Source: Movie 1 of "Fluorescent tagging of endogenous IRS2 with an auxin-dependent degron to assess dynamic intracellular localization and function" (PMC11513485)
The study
The authors use CRISPR/Cas9 to add a tag to the start of the endogenous IRS2 protein, a signalling adaptor for the insulin and IGF-1 receptors, in human triple-negative breast cancer cell lines. The tag contains an auxin-inducible degron, 3x-FLAG and the green fluorescent protein mNeon-green, so that the protein can be followed in live cells or degraded on demand.

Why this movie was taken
To follow tagged IRS2 in individual live MDA-MB-231 knock-in cells after serum removal. Cells start in complete medium (10% FBS) and are then kept in medium without FBS. Green is mNeon-green on endogenous IRS2; there is no separate marker for the nucleus or membrane. Single panel, live confocal imaging, 20x objective, 37 °C. The paper states 8 h of imaging with images collected hourly, but the file has about 65 distinct frames, so the frame interval is uncertain. No clock is printed. Scale bar 10 µm. The treatment is inferred from movie number and text order; the frames carry no treatment label.

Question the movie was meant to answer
Where in the cells is tagged IRS2, and does its distribution change over time without serum?

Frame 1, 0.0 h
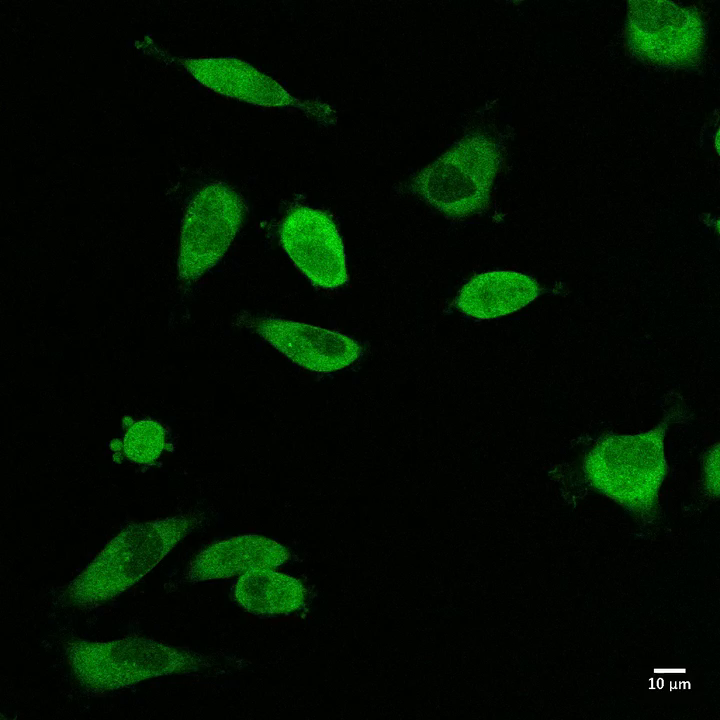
IRS2 is a cytoplasmic adaptor: when insulin or IGF-1 activates its receptor, IRS2 docks on the receptor's phosphotyrosines, is itself phosphorylated and recruits PI3K, which drives AKT signalling, growth and motility. Because the mNeon-green tag sits on the endogenous protein, its signal reports IRS2 amount and location, but not phosphorylation or activity. Removing serum takes away growth factors and should lower receptor input; from other work, this can also relieve mTORC1-driven IRS2 turnover and raise IRS2 transcription through FOXO. The experiment asks whether IRS2 relocates as this happens.

At the start, IRS2 fills the cell bodies diffusely, with a few small bright puncta in some cells that could be vesicles or protein assemblies. In the flatter cells the nucleus stands out as a dimmer oval, so IRS2 is mainly cytoplasmic, although some signal overlies the nucleus. In compact cells this boundary is weak, perhaps because a 20x section mixes in cytoplasm above and below the nucleus. No continuous rim marks the plasma membrane. The cells are mostly spindle-shaped or polygonal, with faint, ruffled protrusions typical of mesenchymal MDA-MB-231 cells. One small round cell carries IRS2-containing blebs and may be dying, dividing or poorly attached.

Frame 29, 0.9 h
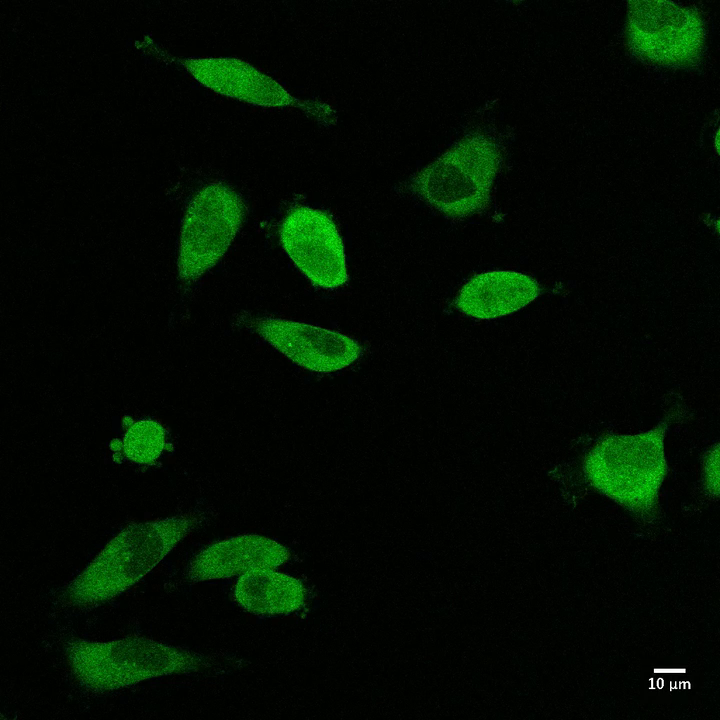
IRS2 keeps the same distribution over this interval: diffuse through the cytoplasm, dimmer over the nucleus in the flatter cells, with no gathering at the cell edge or in the nucleus and no clear change in level.

The stillness itself is suspicious. In other work, MDA-MB-231 cells crawl several micrometres or more in an hour, ruffles remodel within minutes and dynamic blebs usually come and go in a minute or two. Here the lamellar ruffles of the polygonal cell, the blebs on the small round cell and even single IRS2 puncta stay in place. Living cells at 37 °C would hardly hold all of these for nearly an hour, so these frames probably repeat one time point or span far less time than the labels imply. Holding each hourly image for several frames would fit the paper's stated schedule. This interval therefore cannot show that IRS2 resists serum loss, nor that the blebbing cell has died.

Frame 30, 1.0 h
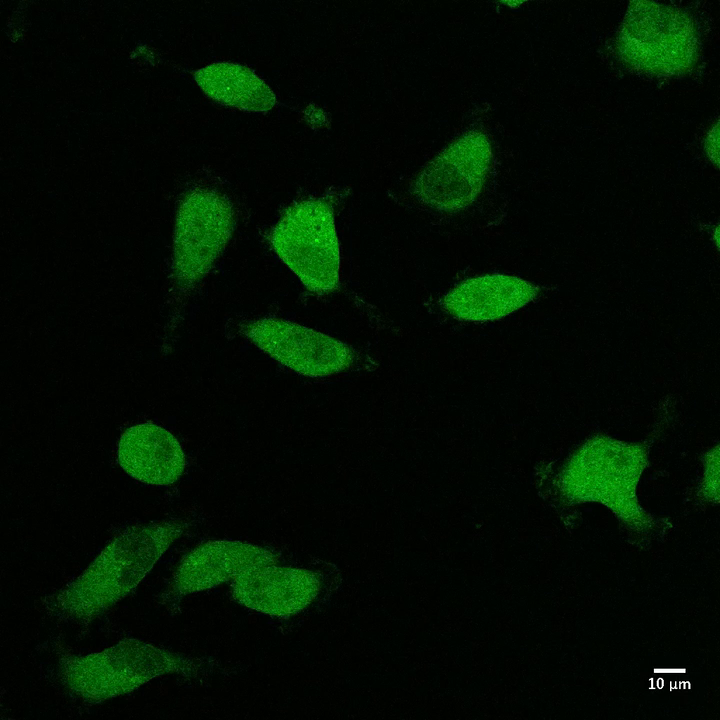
The cells are actively remodelling their shape while IRS2 stays diffuse in the cytoplasm, with no rim at the membrane. Nearly every cell changes at once after the long stillness, which supports the idea that hourly images are held, so this step probably spans about an hour of biology.

The small round cell has lost its blebs and become a larger, smooth oval that still holds IRS2, so dying now looks less likely than recovery, reattachment or leaving mitosis. The long spindle cell has drawn in its body, leaving IRS2-containing tips on very thin tethers, probably because actomyosin contracts while the ends stay adhered. A compact neighbour has spread and sent out ruffled edges, and the polygonal cell has extended a new arm.

The nucleus is less distinct in some cells, including the polygonal one, but still dim in others. This could reflect a focus or cell-height change rather than nuclear entry. Whether serum loss drives the shape changes cannot be told without a control.

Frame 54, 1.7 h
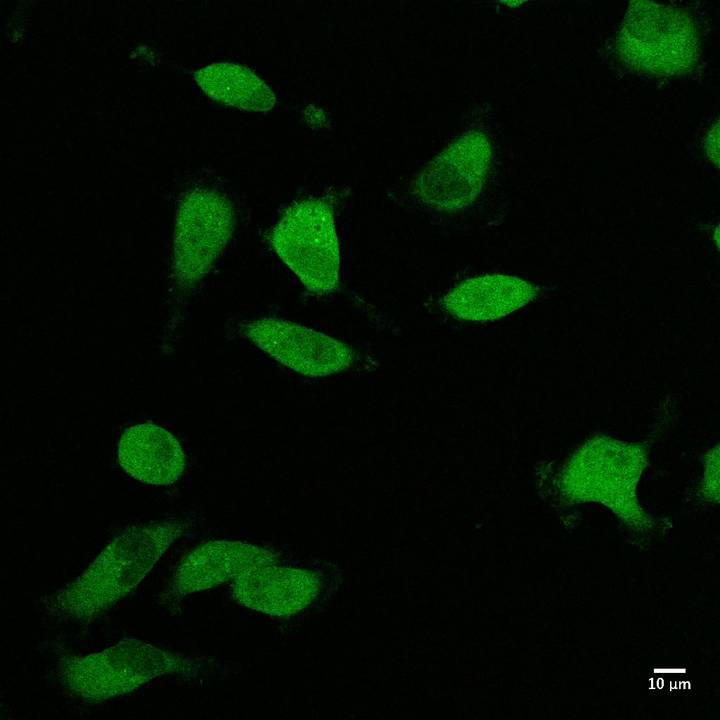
The cells show no visible change over this interval. IRS2 remains diffuse in the cytoplasm, still dimmer over the nucleus in the flatter cells and without a membrane rim, while the ruffles, the thin tethers of the contracted spindle cell and individual IRS2 puncta all hold their positions.

A second complete standstill, straight after nearly every cell changed shape together, strengthens the case that one hourly image is being held, since live cells would hardly pause and restart in unison. The interval therefore probably adds no biological time, and says nothing about IRS2 stability, puncta lifetime or whether the tethers persist. The useful comparison remains between the two distinct states seen so far: the cells reshaped substantially, but IRS2 showed no consistent move to the membrane or into the nucleus.

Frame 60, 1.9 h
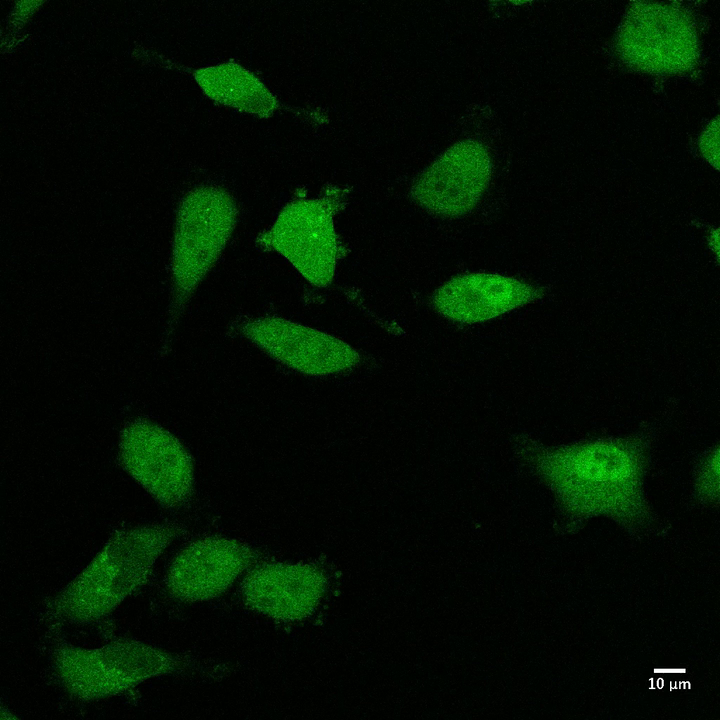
IRS2 now appears to be entering the nucleus in a subset of cells. In the polygonal cell and the spindle cell between it and the upper group, the nucleus has gone from indistinct to brighter than the surrounding cytoplasm, with dark holes that are probably nucleoli excluding IRS2. In several others, including the upper cell whose nucleus was clearly dim, the nucleus now nearly matches the cytoplasm. The two flat cells at the lower left still exclude IRS2, so the response is not synchronous.

Tagged IRS2 is too large to diffuse readily through nuclear pores, so regulated import or reduced export is likely, perhaps as growth-factor signalling falls. Focus or cell thickness may contribute, and a cleaved tag is possible. The fading nuclear boundary at 1.0 h may therefore have been early entry rather than only a focus effect.

Shape changes accompany this: the touching pair separates, one partner with small blebs, and the formerly round cell elongates. This second collective step fits hourly sampling.

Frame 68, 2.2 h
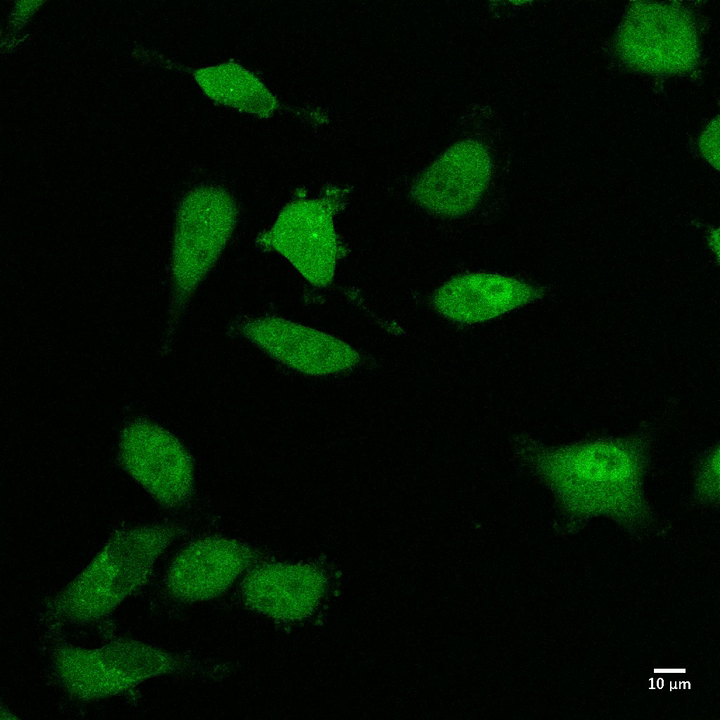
The cells show no visible change here: IRS2 stays enriched in the nuclei of the polygonal and spindle cells, nearly even between nucleus and cytoplasm in several others, and excluded from the nuclei of the two flat cells at the lower left. Blebs, thin tethers and single puncta also hold their places, so this is probably the same hourly image being held. The nuclear signal has therefore not been shown to persist, and its rate of entry cannot be read from this interval.

The held view does sharpen the contrast between cells. In the two flat cells, IRS2 looks granular beside the dim nucleus, possibly on perinuclear vesicles or in assemblies, whereas the cells with nuclear IRS2 look smoother. Such differences within one field argue against a uniform focus shift as the whole explanation, and could reflect differences in cell-cycle stage, attachment or residual signalling, though local cell height still matters.

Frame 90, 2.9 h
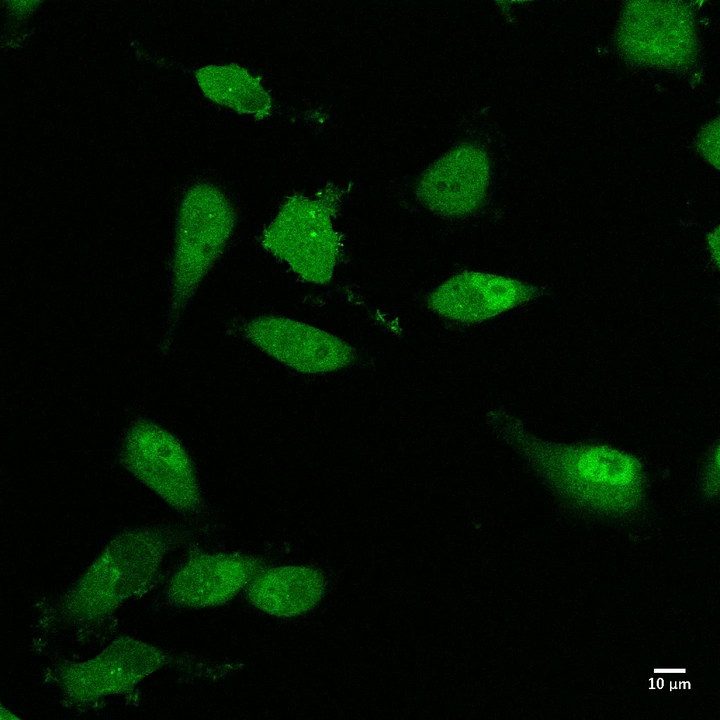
IRS2's nuclear enrichment now persists and spreads. The polygonal and spindle cells keep nuclei roughly 1.8 and 1.6 times as bright as their cytoplasm, with dark, probably nucleolar holes, across a third collective step in cell shape. Because this is probably a new hourly sample, it gives the persistence that the held image could not. Three more cells now join them: both partners of the separated pair, the right one with bright signal around two small holes, and the cell above the lower-left group. This last one is the formerly round, blebbing cell, so it has respread, elongated and then gained nuclear IRS2 within about three hours. That makes recovery, reattachment or exit from mitosis more likely than death.

The two flat cells still exclude IRS2, their nuclei at about 0.6 of the cytoplasmic signal, with granules beside the nucleus. Cells thus seem to respond at different times or not at all, favouring cell-by-cell control of import or export, though height changes still contribute.

The polygonal cell has drawn in its lower arms and extended one long process, becoming polarised. The pair's right-hand partner has lost its blebs, so its blebbing was reversible. The triangular cell's blebs have given way to fine spikes, perhaps filopodia or retraction fibres, which a slightly lower focal plane could accentuate.

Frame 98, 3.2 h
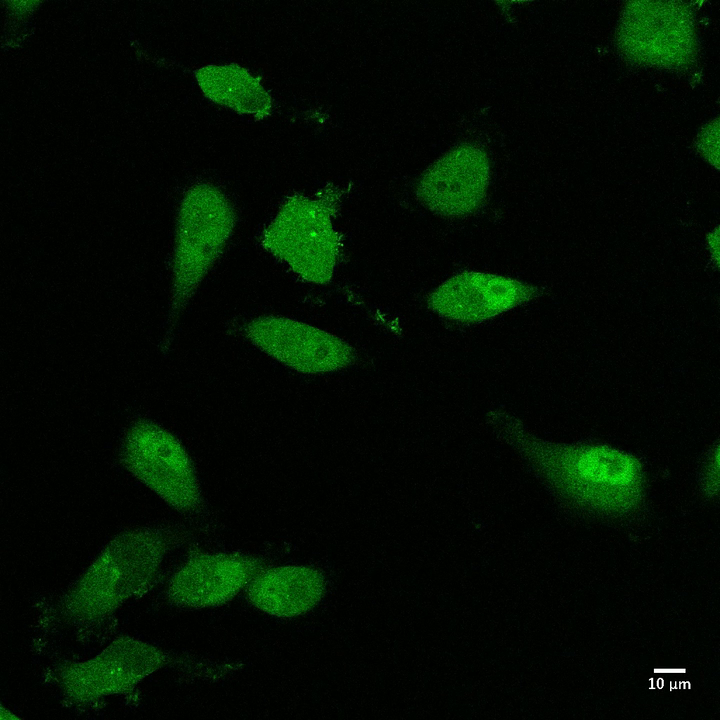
The cells show no visible change over this interval: IRS2 puncta, the triangular cell's fine spikes and the polygonal cell's long process all hold their places. This is probably another held hourly image, so it adds no evidence that nuclear IRS2 is stable.

The held view does refine where IRS2 sits. The polygonal cell still gives the best case for nuclear enrichment, with a bright, nucleus-sized oval around dark, probably nucleolar holes. In the cell above the spindle cell, two similar holes lie in otherwise even signal, suggesting that IRS2 is nearly balanced between nucleus and cytoplasm but kept out of nucleoli.

The spindle cell's bright patch is kidney-shaped, sharply bounded and about 120 µm² in section, close to the nucleus of the cell above the lower-left group, and it encloses a dark, rounded hole. It is therefore probably an indented nucleus with a nucleolus. The dimmer rounded area in its hollow, with small puncta and a vacuole-like hole around it, is more likely juxtanuclear cytoplasm, where the Golgi and centrosome usually lie. A nuclear marker would be needed to settle this.

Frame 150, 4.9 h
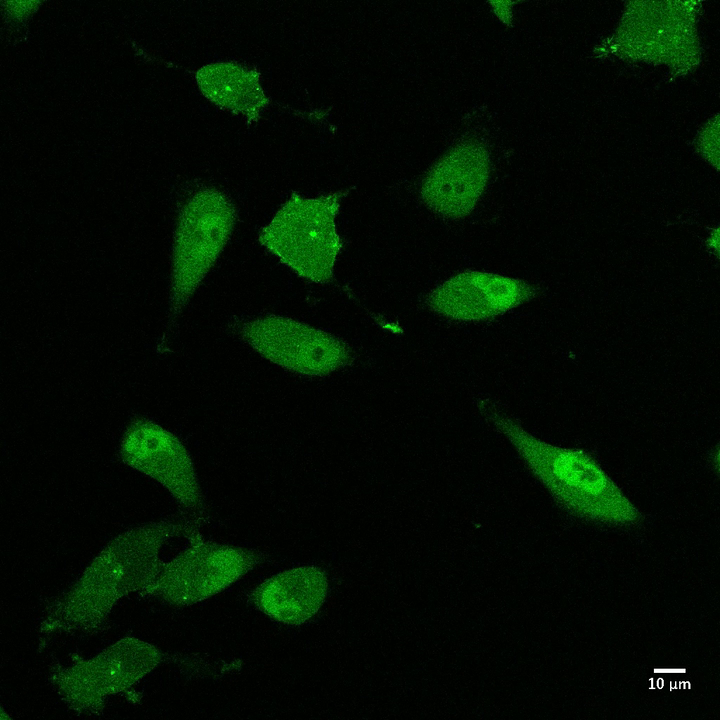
IRS2 stays enriched in the polygonal cell's nucleus through two further collective steps, probably two new hourly samples, so this is sustained retention rather than a brief pulse. The enrichment holds as the cell draws into a slender spindle, which makes shape or height alone a weaker explanation. The cell above the lower-left group and both partners of the pair now show clearly bright nuclei, about 1.5 to 1.7 times their cytoplasm. The right partner's nucleus lies where its dim nucleus lay at the start and encloses a dark, probably nucleolar hole; the left partner's shows no clear hole. A similar oval emerges in the tapered cell at upper left. Continued import or weaker export could explain this, and cytoplasmic signal falls as nuclear signal rises in several cells, which fits redistribution.

The two flat cells respond differently. Their nuclei stay dim, at about 0.7 of the cytoplasmic signal, while the scattered granules beside the nucleus give way to one dominant, much brighter punctum. IRS2-containing vesicles or assemblies may be gathering there, although a lower focal plane could also sharpen them.

The pair has moved apart, its left partner now touching the upper flat cell, while the triangular cell's spines have largely retracted. Without a serum-fed control, neither the relocation nor the motility can be assigned to serum loss.

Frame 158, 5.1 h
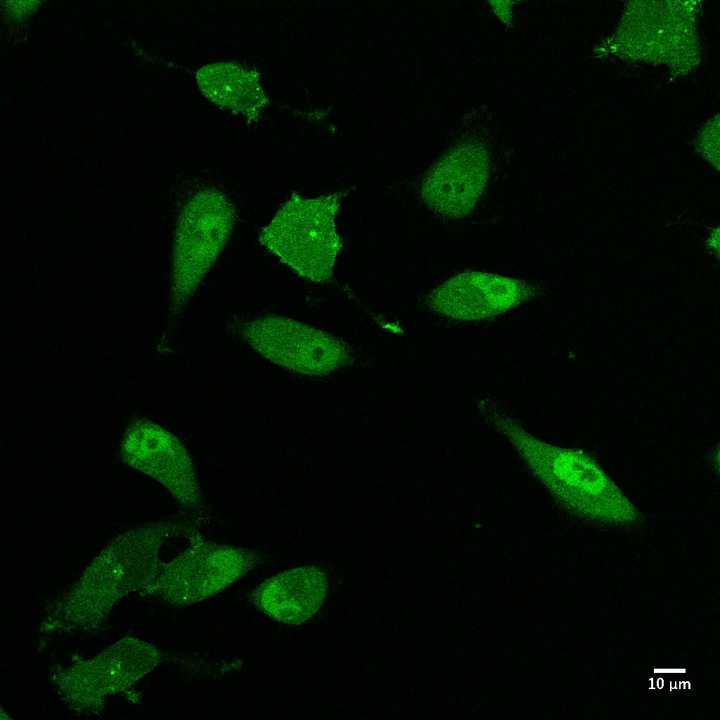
The cells show no visible change here: nuclear-enriched IRS2, single puncta and the triangular cell's thin tether with its bright tip all hold still. This is probably another held hourly image, so it adds no evidence on how long IRS2 stays in nuclei.

The held view does reveal a pattern. Cells with nuclear IRS2 have smooth signal and soft, fading edges, whereas the triangular cell, the flat cells and the spiny, contracted cell near the top have crisp edges, surface spikes and bright puncta. The section may lie nearer the attached surface in this second group, and in the triangular cell no nucleus can be made out at all. Yet the flat cells and the contracted cell near the top still show a dim, nucleus-sized oval in the same plane. The section therefore reaches their nuclei and finds little IRS2 there, so height alone does not explain why neighbours differ.

The former polygonal cell remains the strongest case for nuclear IRS2, since its nucleus outshines cytoplasm in the same section.

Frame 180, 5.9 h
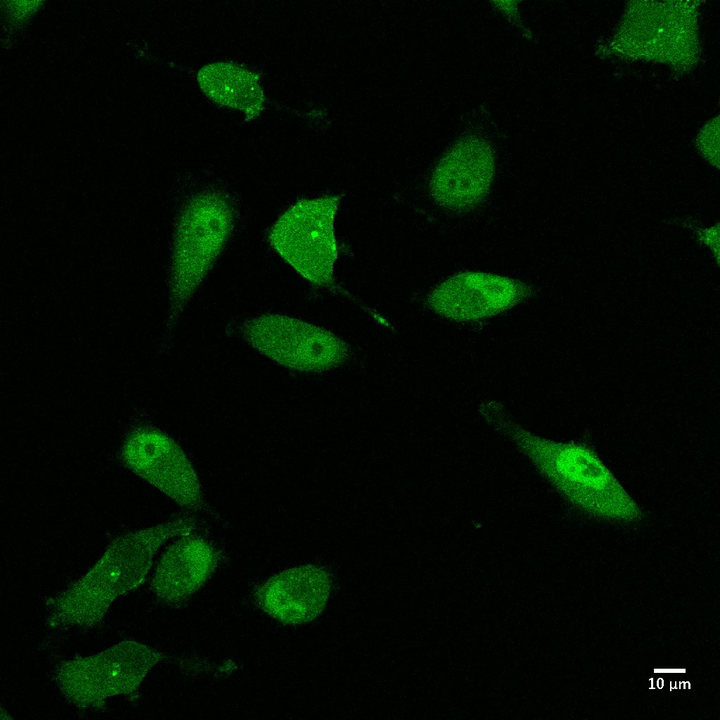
IRS2 stays enriched in the former polygonal cell's nucleus and in the cell above the lower-left group through another collective step, probably one new hourly sample. Both hold about the same nuclear-to-cytoplasmic contrast and still show dark, probably nucleolar holes. In these two, IRS2 looks like a maintained balance of import, export or retention rather than continuing accumulation. In the cell above the spindle cell, whose nucleus was one of the dimmest at the start, the nuclear signal now slightly exceeds the cytoplasm.

The pair's left partner has rounded up and lost its bridges to the upper flat cell, probably through weakened adhesion and actomyosin contraction, yet keeps its bright nucleus. Right beside it, the flat cell's dim nucleus is outlined clearly, next to its persistent punctum. Because the section cuts both nuclei, a real difference between the cells is more plausible than a focus effect.

The triangular cell's spikes are smoother and its tether shorter, but surface spikes fade in other cells too, so a slightly higher focal plane may contribute. Many cell bodies move only about 1 to 2 µm, so motility is now low.

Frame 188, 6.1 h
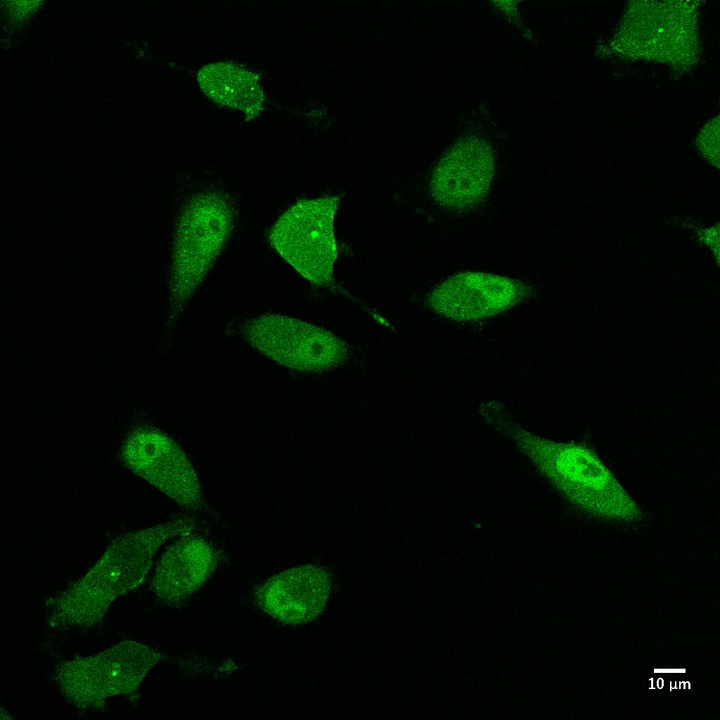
The cells show no visible change here: nuclear-enriched IRS2, the triangular cell's tether and individual puncta all hold still. This is probably the same hourly image being held, so it adds no evidence of how long IRS2 stays in nuclei.

The held view does suggest that IRS2 sits in two different patterns. The two flat cells, the triangular cell and the spiny, contracted cell near the top each have one or a few dominant bright puncta and no nuclear enrichment. In the flat cells these puncta stand out two to three times more strongly than at 1.9 h, while the nucleus has stayed dim. The main punctum lies close to the nucleus there, so it may be a vesicle cluster or assembly near the centrosome. Cells with nuclear IRS2 lack such a dominant punctum. IRS2 may thus gather in different compartments in different cells, although the focal plane could produce part of this split.

The spindle cell's bright region still encloses a dim hole, which again fits a nucleus with a nucleolus.

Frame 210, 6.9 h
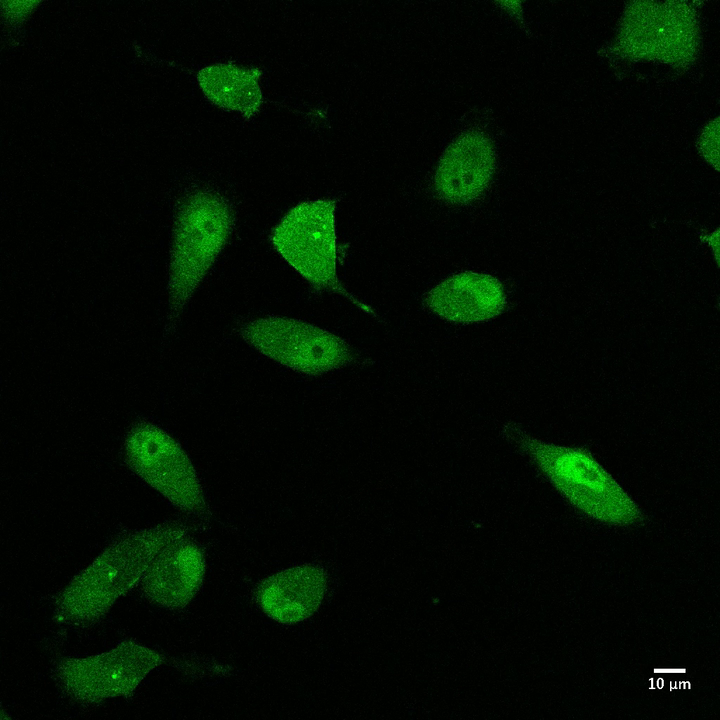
IRS2's distribution looks close to a plateau in the cells that were enriched first. In what is probably one new hourly sample, the former polygonal cell and the cell above the lower-left group keep bright nuclei with dark, probably nucleolar holes, at about the same contrast as before. Slower cells may still be gaining: the cell above the spindle cell and the one below the triangular cell now show nuclei modestly brighter than their cytoplasm, around clear holes. The former polygonal cell holds its enrichment while shortening from about 58 to 48 µm. The triangular cell's tether also shortens, yet its dominant punctum remains, suggesting a long-lived assembly or vesicle cluster.

The spindle cell has pulled in its tapered end and rounded, probably through contraction or weaker adhesion. Its bright nucleus still curves around a dimmer area, probably the centrosome–Golgi region, although the internal hole is now less distinct.

The pair's left partner again presses against the upper flat cell, so their separation was temporary. The flat cell's nucleus still holds only about half the cytoplasmic signal, so this contact brings no sign of IRS2 entry.

